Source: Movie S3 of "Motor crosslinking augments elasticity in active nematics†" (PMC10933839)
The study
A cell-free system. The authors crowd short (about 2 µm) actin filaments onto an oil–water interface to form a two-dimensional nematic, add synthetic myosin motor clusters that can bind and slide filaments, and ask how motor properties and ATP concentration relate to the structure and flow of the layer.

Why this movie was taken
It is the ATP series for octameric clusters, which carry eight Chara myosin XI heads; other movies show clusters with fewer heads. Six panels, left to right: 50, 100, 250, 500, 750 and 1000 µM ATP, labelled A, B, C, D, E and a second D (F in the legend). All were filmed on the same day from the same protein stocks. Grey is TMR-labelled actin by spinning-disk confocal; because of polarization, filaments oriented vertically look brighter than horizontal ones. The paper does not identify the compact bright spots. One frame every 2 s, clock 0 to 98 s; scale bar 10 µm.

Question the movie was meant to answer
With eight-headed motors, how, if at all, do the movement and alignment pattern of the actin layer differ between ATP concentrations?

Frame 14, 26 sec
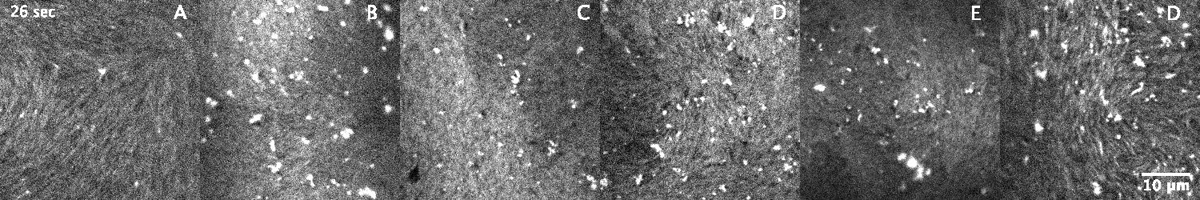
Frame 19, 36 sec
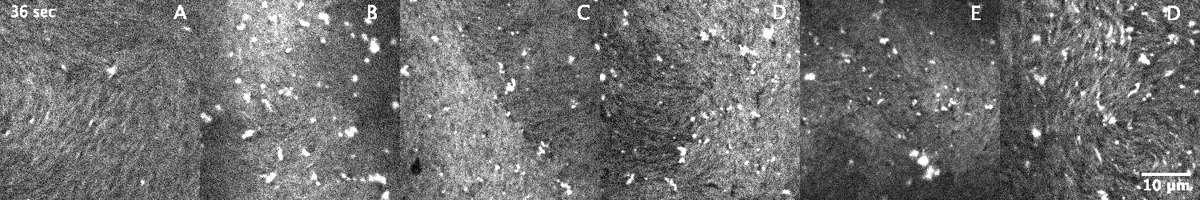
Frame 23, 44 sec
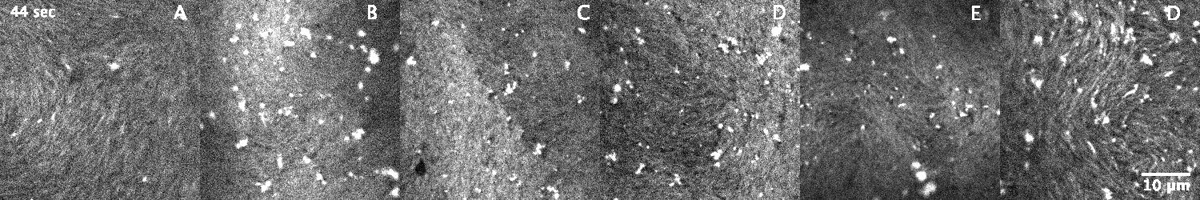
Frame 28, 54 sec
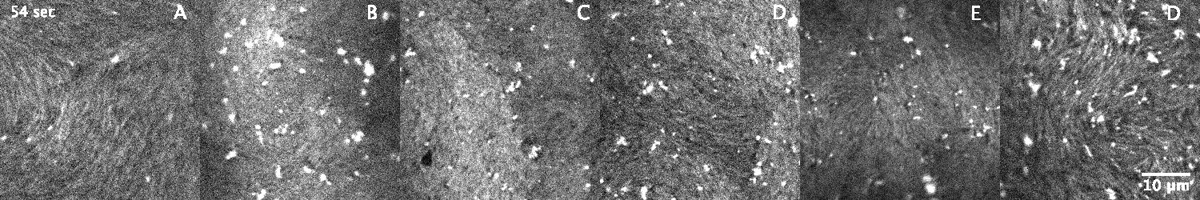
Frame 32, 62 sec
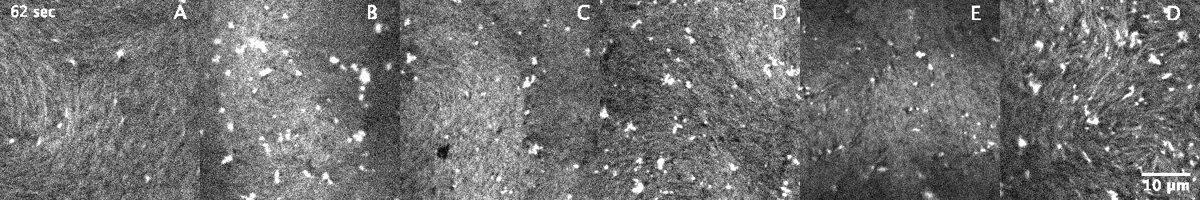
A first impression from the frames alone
Filaments turn strongly and form tight arcs although the layer is hardly transported. Seen: central filaments lean by about 40° between 26 and 96 s and nested arcs appear, while spots and texture move only about 0.1 µm/s. Established: in an active nematic, bending is normally coupled to flow. Inference: brief-binding motors may turn neighbours locally without building long-range flow, or low effective crosslinking may soften the layer so that it bends on short lengths. Slow shear acting over 70 s could also add up to this turn, so the test is whether the measured velocity gradients are large enough.

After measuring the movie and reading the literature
Slow local shear turns most of the filaments
In the one field shown at 1 mM ATP the filaments do turn by tens of degrees and curl into tight arcs, but the slow, short-ranged flow is sheared enough to account for most of that turn.

Two things cannot be tested here: why the flow is short-ranged, and whether a second 1 mM ATP field behaves alike. Only one field exists, and the tetramer and trimer movies lack usable filament texture. What can be tested is whether the filaments in this field turn more than their flow allows. Mostly they do not.

The turn is real. Central filaments lean over by about 30-40° and arcs form at lower right. A bright rod rotated from 78° to 134°. The layer is also slow, 0.07 µm/s, the slowest of six panels.

'Hardly transported' misleads. In 68 s the material moved a median 4.5 µm, more than two filament lengths, and neighbouring regions moved in different directions. Vorticity of about 0.02 per second, acting for a minute, can turn a filament by tens of degrees.

I ran the proposed test: each material point was carried by the measured flow and its filament rotated by local vorticity and strain. Error fell from 18.4° to 7.5°. Flow beat transport alone in 13 of 13 patches that turned more than 15°, and in 11 of 12 at 50 µM. Reversed or mirrored flows failed. Spots alone gave the same answer. Could the velocity measurement have mistaken turning for flow? Synthetic filaments spinning in place by 39° gave a predicted 0.2°, while a synthetic vortex turn of 33° was recovered as 29°. The method therefore separates the two cases and reads somewhat low.

The account is not complete. Of 125 strongly turning points, 73 are predicted within 15° and 21 miss by more than 30°; one arc patch misses by 37°. Blurred shear explains part of this; a small extra turning term is not excluded. Some windows in noisier panels did not favour flow. At the centre, about a third of the apparent lean is drift of already tilted material.

The paper already plots this state: at 1000 µM octamers have both the lowest speed and the smallest vortices (Fig. 3E,F; Fig. S3), which the authors attribute to weaker crosslinking. They do not compare turning with flow. A microtubule active nematic obeys the same rule, with strain coupling near one and no detected elastic term (PMC10321743).

Conclusion: a correct sighting with an ordinary explanation, shown in one field. Local motor turning is not needed for most of it; softening remains untested.

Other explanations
1. Local motor-driven turning without flow, as main cause: about 0.04. Against: 13 of 13 patches favour flow, and a synthetic no-flow turn gives a prediction near zero. As a small extra term it stays open: one arc patch misses by 37°.
2. Only exchange of filaments: about 0.02. It contributes at the centre (-31° fixed versus -19° material), but one rod turned 56° (n = 1 rod) and transport alone leaves 18.4°.
3. A softer layer bending on short lengths: untested. It may be why the flow is short-ranged and is the paper's inference, but it adds no separate turning.
4. Polarization, bleaching or display artefact: under 0.02; orientation comes from texture and a rod's shape turned too.

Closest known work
PMC10321743 (passages opened), nearest: microtubule-kinesin active nematic at an oil-water interface; data-driven director equation with vorticity plus strain coupling very close to 1 and no detected elastic term. Same kinematic rule; differs in filament, motor and speed. Left as new: only one more, slower, actin-myosin XI example.
PMC10933839 (source, opened): same sample; reports speed and vortex size, not director turning.
PMC13044720 (passages opened): foreign rods beside a microtubule film move with it and are coupled to its velocity gradients.
PMC5117871 (search abstract only): flow aligns cortical actin in C. elegans; flow-alignment coupling quantified.

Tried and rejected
Null flows (mirrored, rotated, reversed) did not predict the turn; holding points fixed with no flow left 24.4°; vorticity without strain left 12.3°. Six velocity inputs agree. Went against or inconclusive: 100 µM frames 24-34 (17.4° versus 16.5°) and several long windows at 100, 250 and 750 µM with r near zero and few points; tetramer B and trimer D windows; one of 12 patches at 50 µM; sparse affine fits. The first version of this report listed a paper id that came from no tool result; it is removed.

